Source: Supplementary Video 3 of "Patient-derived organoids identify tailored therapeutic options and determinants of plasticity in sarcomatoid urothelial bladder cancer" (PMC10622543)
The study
The authors grow long-term 3D organoid lines from human bladder tumours, one from a sarcomatoid tumour (SarBC-01) and others from conventional urothelial carcinomas, and compare their appearance, genes, drug responses and behaviour in culture.

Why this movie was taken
It is one of four films of an in vitro invasion assay, one per organoid line. This one shows UroBC-16, a conventional urothelial carcinoma line (passage 16), with no drug treatment. Single cells from organoids were left 5–8 days in a low-adherence U-shaped well to form a spheroid; most of the medium was then replaced with Matrigel and the well was filmed in an Incucyte live-cell imager. Single bright-field panel, no fluorescent marker; the spheroid appears dark on a grey background. In the assay, spheroids were followed for 7 days after Matrigel was added and their area was measured over time. The movie has 87 frames; the frame interval is not stated, and no clock or scale bar is visible in the frames seen.

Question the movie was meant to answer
How do the size, shape and edge of a UroBC-16 spheroid behave over time in Matrigel, and do cells invade the surrounding gel?

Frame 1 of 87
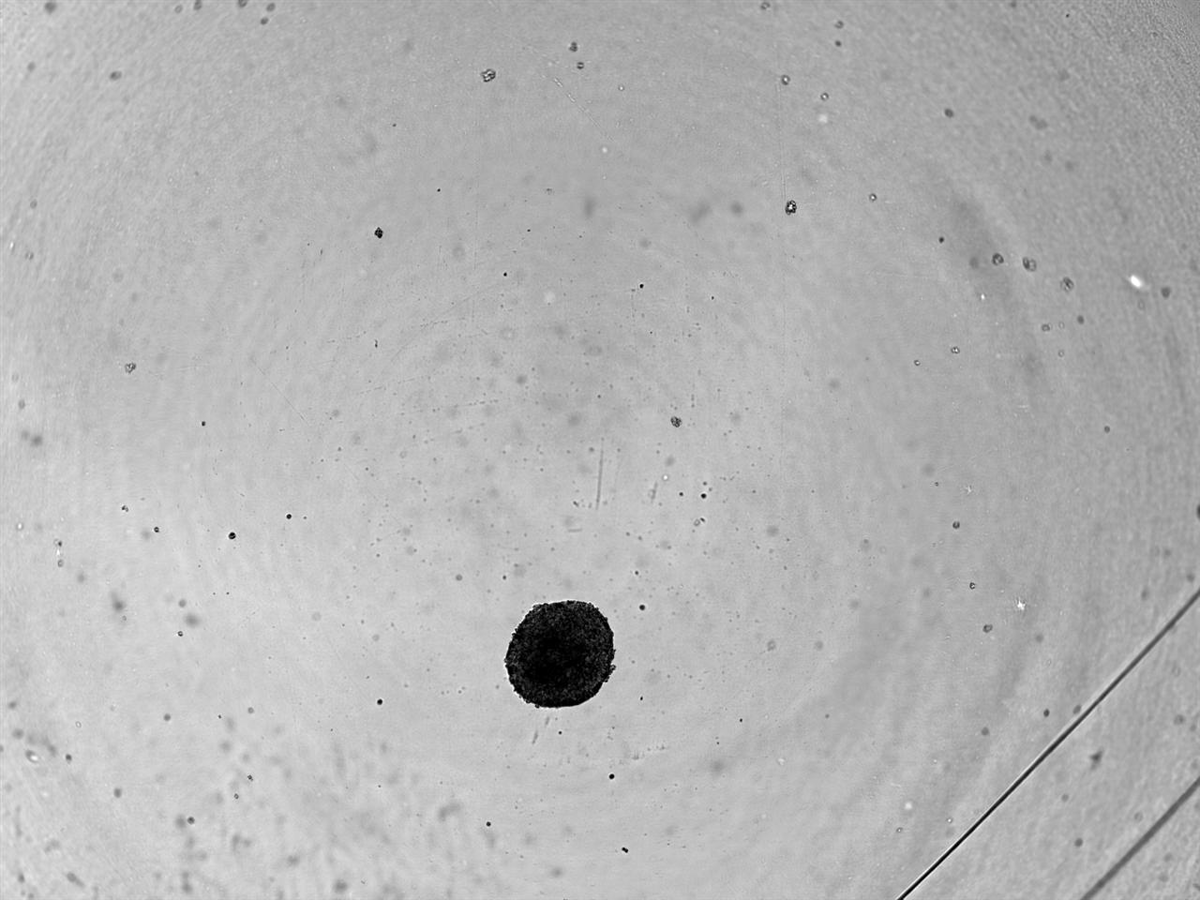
The bladder cancer cells of line UroBC-16, seeded singly where they could not grip the plastic, have held onto one another instead and built a single compact spheroid. Carcinoma cells of epithelial type typically do this through E-cadherin junctions tied to contractile actin, which round the aggregate up; no marker here shows those molecules. The mass is nearly circular and so thick with cells that it blocks most of the transmitted light, especially at its centre, so the frame cannot tell us whether core cells are alive, starved of oxygen or dying.

Matrigel, a basement-membrane gel rich in laminin and collagen IV, now gives the outer cells something to bind through integrins. They could stay cohesive and proliferate, push out as multicellular buds, or loosen their junctions and migrate in as strands or single cells, perhaps degrading matrix with proteases. The assay tests which of these this conventional urothelial line does, and growth of area alone would not prove invasion.

At the start there is no sign of invasion: the boundary is sharp, roughened only by small bumps about the size of rounded surface cells, with no strands or protrusions entering the gel. The scattered specks are probably debris and a few unincorporated cells, since they show no connection to the spheroid.

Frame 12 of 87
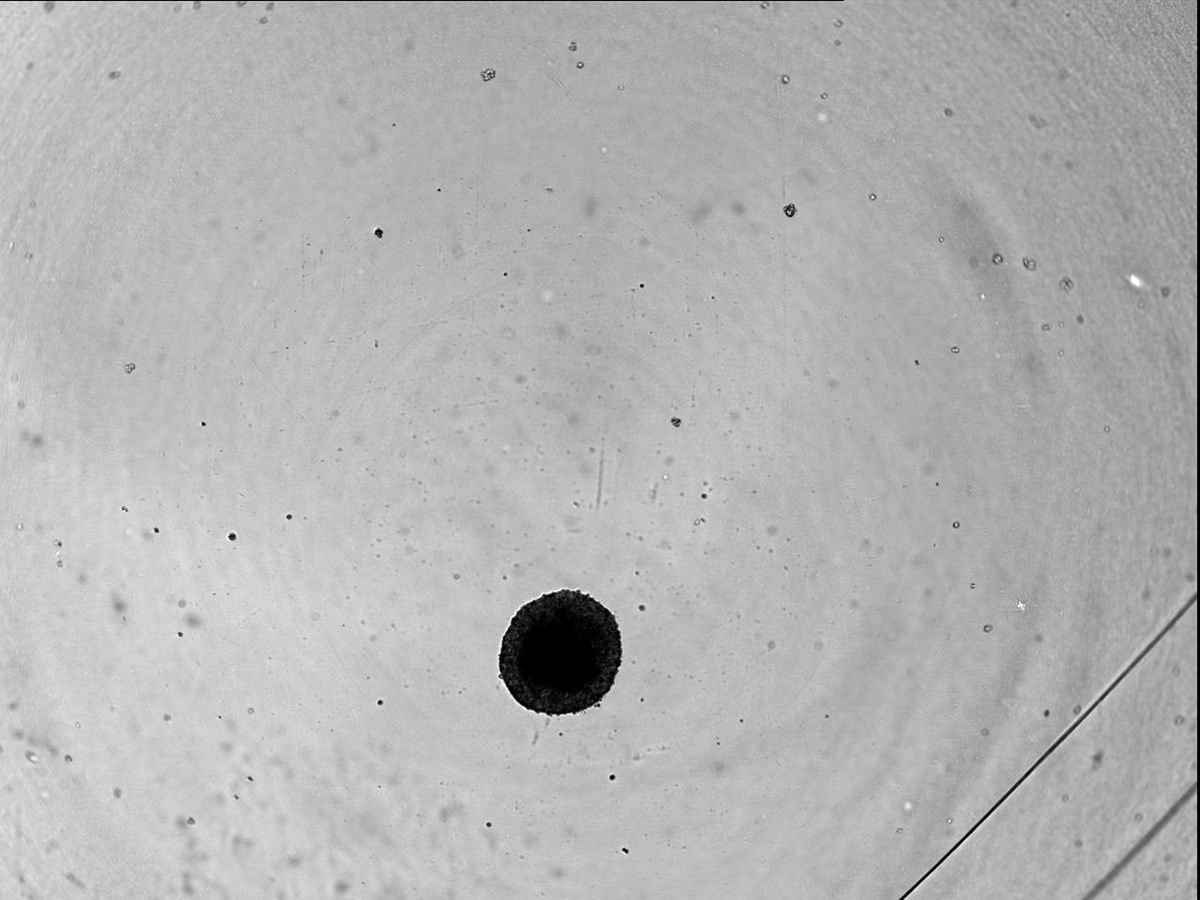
The spheroid is expanding as one cohesive body. Its diameter has risen by about 15%, so its projected area is up by roughly 30%, gradually and on nearly all sides. Proliferation is the simplest explanation, with daughter cells staying attached and pushing the surface into the soft gel. Swelling or loosening of cell packing could add to this, and bright-field cannot count divisions. Simple flattening fits less well, because a thinning mass should transmit more light, whereas the centre has become more opaque.

That centre now forms a distinct dark core inside a granular, slightly more transparent rim. A longer light path through a thicker middle could produce this, as could denser packing or accumulating dead cells. In other large spheroids, dividing cells concentrate near the nutrient supply at the rim, but no marker tests that here.

The outer cells still hold a sharp, rounded boundary with only cell-sized bumps, and no strands or detached cells enter the Matrigel. This is growth without visible invasion so far.

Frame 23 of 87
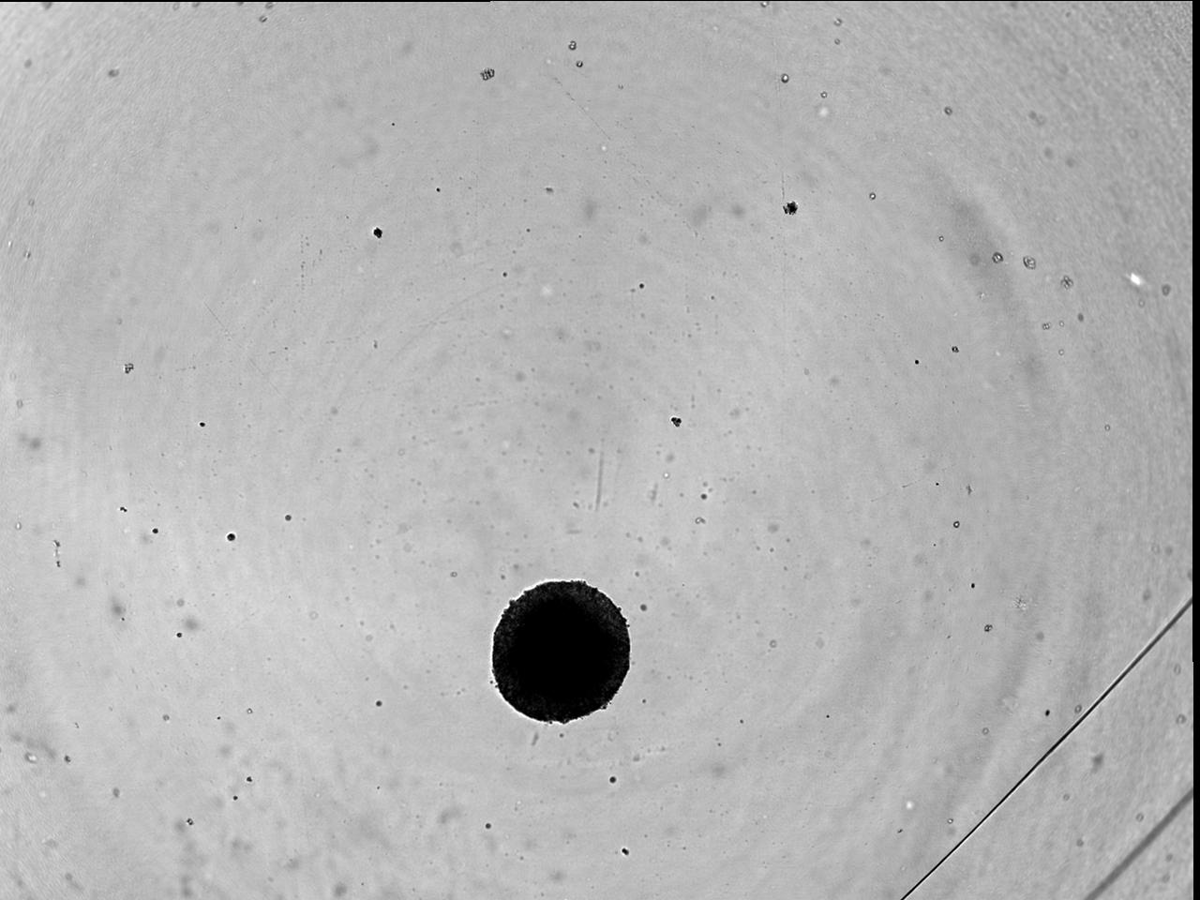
The UroBC-16 spheroid keeps growing as one cohesive mass: its diameter rises by another 14%, so its projected area is up by nearly 30%, and it remains almost circular. The increase is gradual and occurs on all sides, as expected if divisions are spread around the mass and daughter cells keep their junctions. The fractional gain equals that of the preceding interval, so the margin itself has moved about 15% farther. That is what division spread through much of the mass would give, whereas a dividing layer of fixed depth would add the same width each time, but two intervals cannot separate these firmly.

The opaque core now reaches closer to the edge, leaving a narrower granular rim. The spheroid is therefore probably thickening as well as widening, which further weakens simple flattening; denser packing or dead cells could also contribute. The rim's optical width does not measure the proliferating layer.

The surface cells still form only small bumps, and no strands or cells leave for the Matrigel. Expansion continues without visible invasion.

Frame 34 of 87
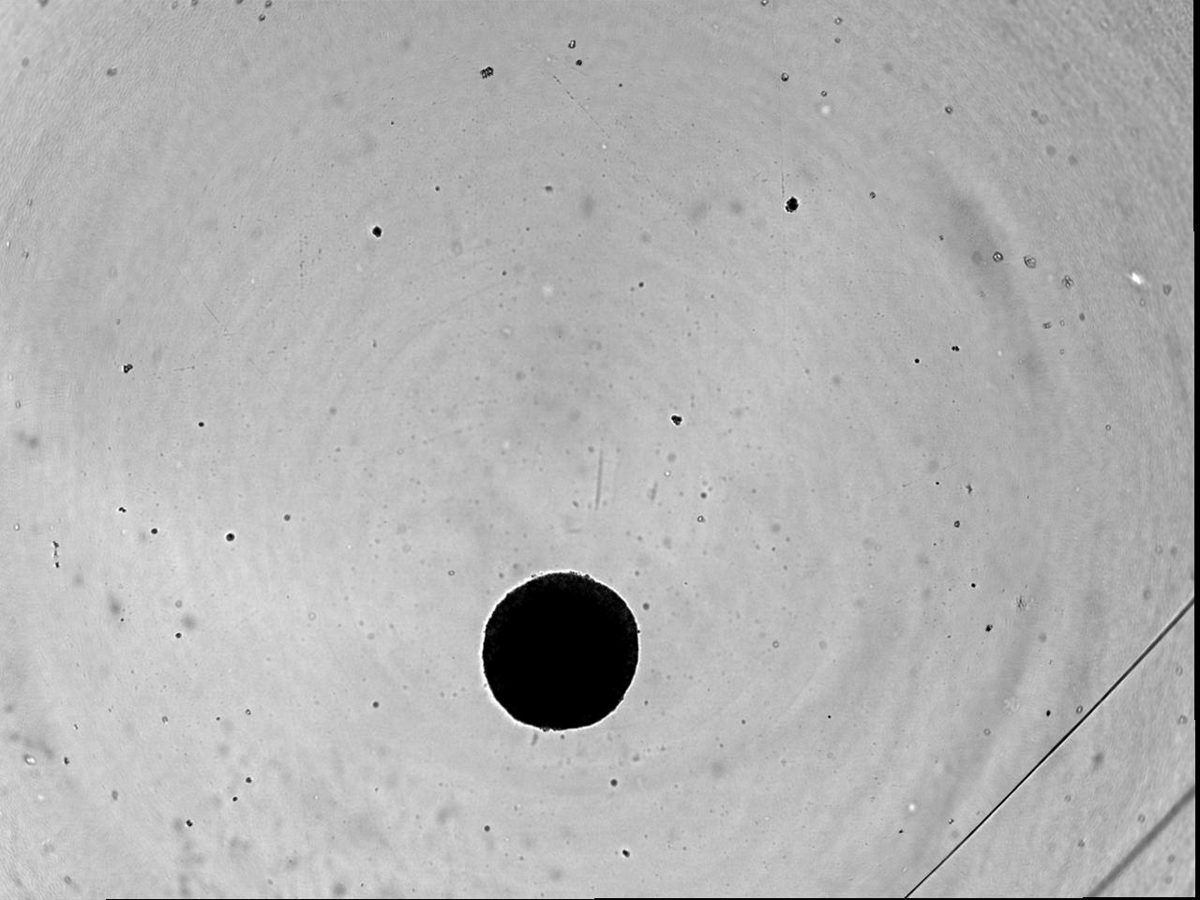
The UroBC-16 cells keep enlarging the spheroid as one cohesive body while its outline becomes smoother. Diameter rises steadily by another 12%, so projected area is up by about a quarter, on all sides. Proliferation with daughters staying attached still explains this best. The margin has moved about as far as in the preceding interval rather than farther, so the fractional gain has eased slightly. That fits growth weighted toward an outer layer at least as well as division through much of the mass, though the differences are too small to decide.

Many of the cell-sized surface bumps have flattened into a more even contour, with only a few left. The outer cells are probably spreading against their neighbours and tightening their junctions, perhaps helped by integrin binding to Matrigel. Nearby specks have blurred over the same period, so a shift of the widest contour away from the focal plane could also hide some bumps. The granular rim has almost gone, consistent with further thickening or denser packing; it does not report cell death.

No strands, buds or detached cells enter the gel, and the smoother edge gives no sign of invasion beginning here.

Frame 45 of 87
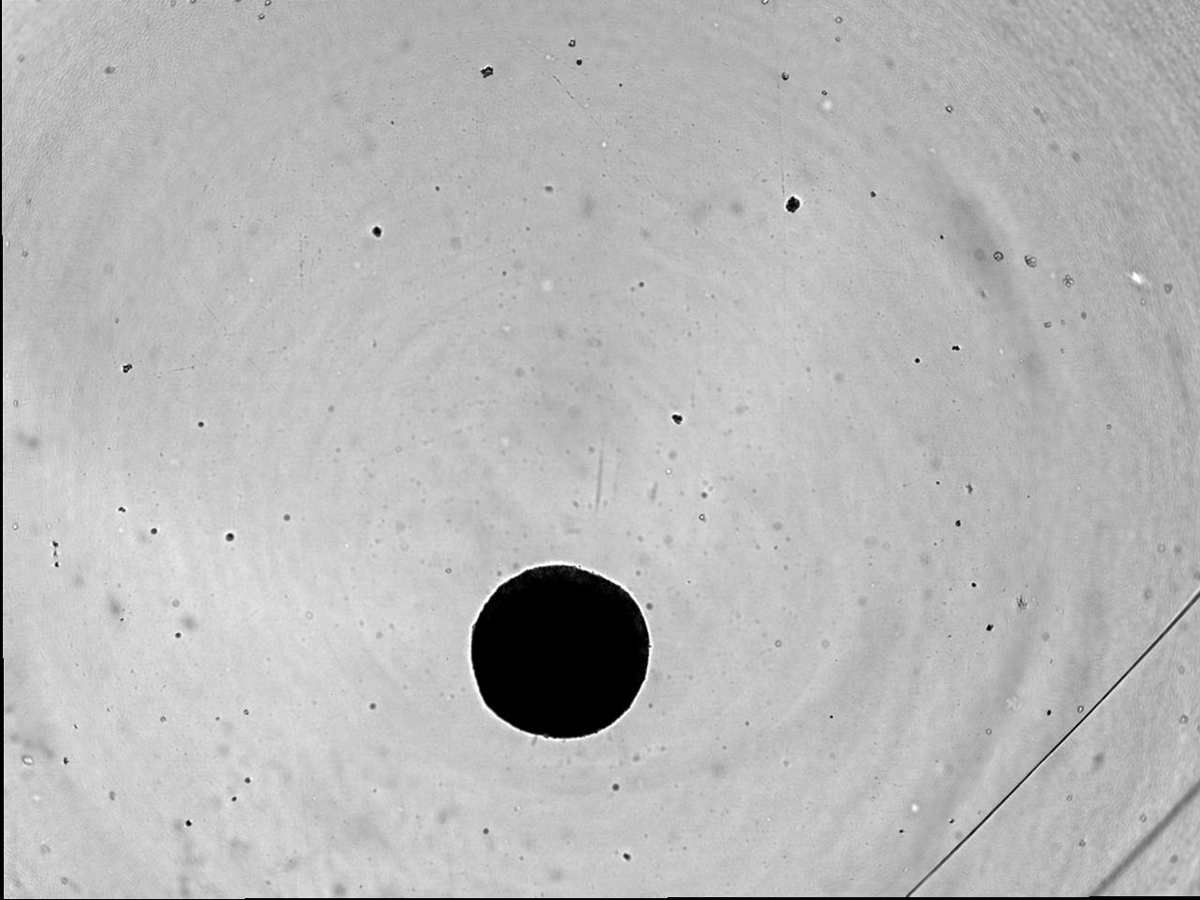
The UroBC-16 cells keep adding to one cohesive mass, which now grows slightly unevenly: it has widened by about 14% along one axis and 10% along the other, so projected area is up by roughly a quarter. The gain is gradual, without a burst or a stall. Continued proliferation with daughters held together still fits best. The slight oval and flattened facets may reflect local differences in division or gel resistance, or the curved well floor; none can be separated here.

The spheroid appears to push the Matrigel outward. Several nearby specks have shifted slightly away from it while most distant ones stay put, as expected when an expanding body displaces an elastic gel. Strong inward pulling by invading cells would tend to do the opposite, though the shifts are very small.

The surface cells form an even smoother edge and send out no strands or buds. A cell-sized bump early in this interval sank back into the contour within a few frames, and a similar tiny point has just appeared on the same flank, so such points may be brief surface events. The rounded speck now almost touching the margin was already in the gel and is being approached by the growing surface, so it is not an escaping cell.

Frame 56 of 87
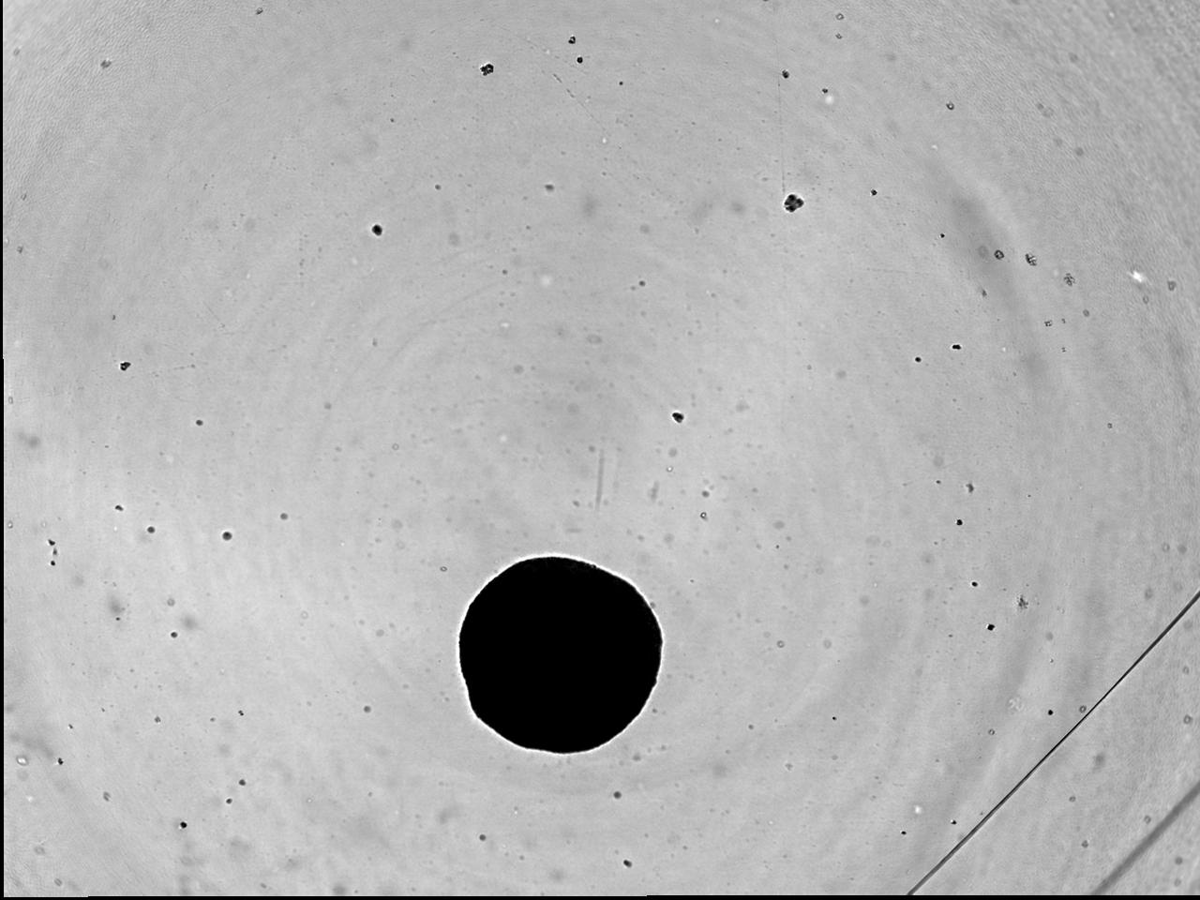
The UroBC-16 cells keep enlarging one cohesive spheroid at a similar rate along both axes: diameter rises by about 13% and projected area by 28%. The margin moves about a fifth farther than in the preceding interval. That favours division through much of the mass over growth in a thin outer layer of fixed depth, although swelling or spreading could contribute. A central arrest of division is therefore not evident in the outline, but the opaque core still hides cell viability.

Growth is no longer even around the edge: the outer cells advance about twice as far on the fastest flank as on the slowest, leaving broad facets and one slight indentation on a continuous surface. In other tumour spheroids grown in agarose, cells divide less where the gel presses harder (PMC2645686); uneven gel resistance is therefore a plausible cause here, as is uneven division itself. No strands or buds extend from the facets.

Specks on several sides move farther outward, some well away from the spheroid, consistent with gel displacement, though gel swelling could add to this. One distant cluster has gained a lobe and about 40% in projected area. It may be unincorporated cells proliferating, but the lobe appears within a few frames, so the cluster may simply have opened or turned. Its initial separation argues against it being invaders.

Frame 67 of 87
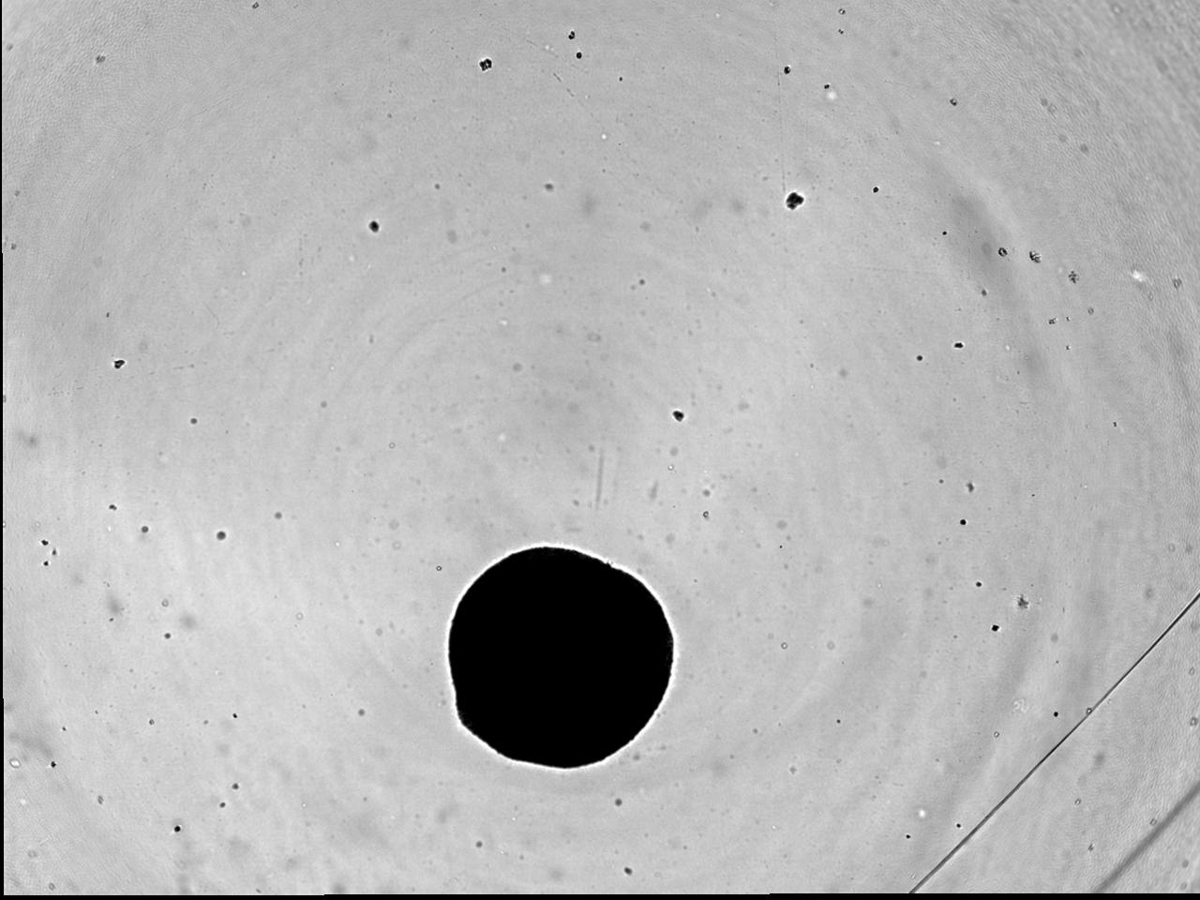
The UroBC-16 cells are still growing as one cohesive mass, with diameter up by 11–12% and projected area by about a quarter, gradually and along both axes. The absolute width gained about matches the preceding interval, so the fractional gain has eased. This weakens my earlier case for division through much of the mass: slower division in the core, or growth weighted toward the outer cells, fits at least as well, though the difference is small.

The outer cells are shaping a blunt shoulder on one flank, sharpened by a shallow concavity beside it. Uneven division or local gel resistance probably explains it. An early collective bud is possible, but it stays broad and continuous with the spheroid, and no strands or cells leave for the Matrigel.

Specks drift outward again, some distant ones as much as nearer ones, while marks on the well stay fixed. Pushing by the spheroid alone should fade with distance, so gel swelling or creep probably contributes more than I suggested.

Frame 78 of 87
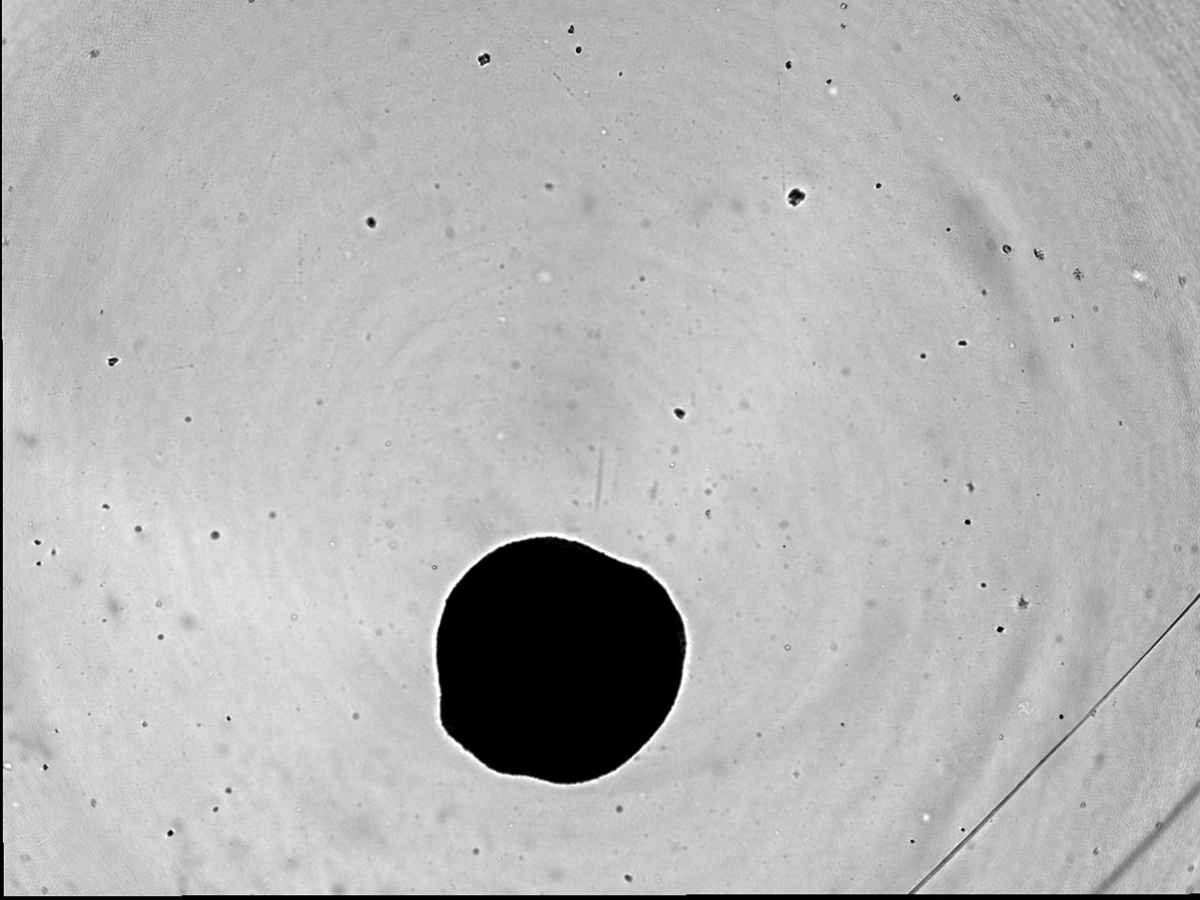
The UroBC-16 cells are still building one cohesive mass, but its surface now advances unevenly enough to make it gently lobed. Diameter rises steadily by about 12% along both axes, so projected area is up by about a quarter. That fractional gain matches the preceding interval, so growth shows no further slowing, and the outline cannot settle how division is shared between core and outer layer.

The outer cells advance least on the flank roughly opposite the shoulder, beside a small surface irregularity, where an earlier flat facet has become a shallow indentation between broad convex areas. At the shoulder they advance most, more than twice as far, so it stands out further from the outline than before. Local differences in division, adhesion or gel resistance probably cause this. The growing prominence keeps a collective bud possible, but the shoulder remains broad and continuous with the mass, with no narrowing base, and no strands or cells enter the Matrigel.

Nearby specks move outward less than the advancing margin, and often less than distant ones. This again favours gel swelling or creep over simple pushing, although specks at other depths could differ.

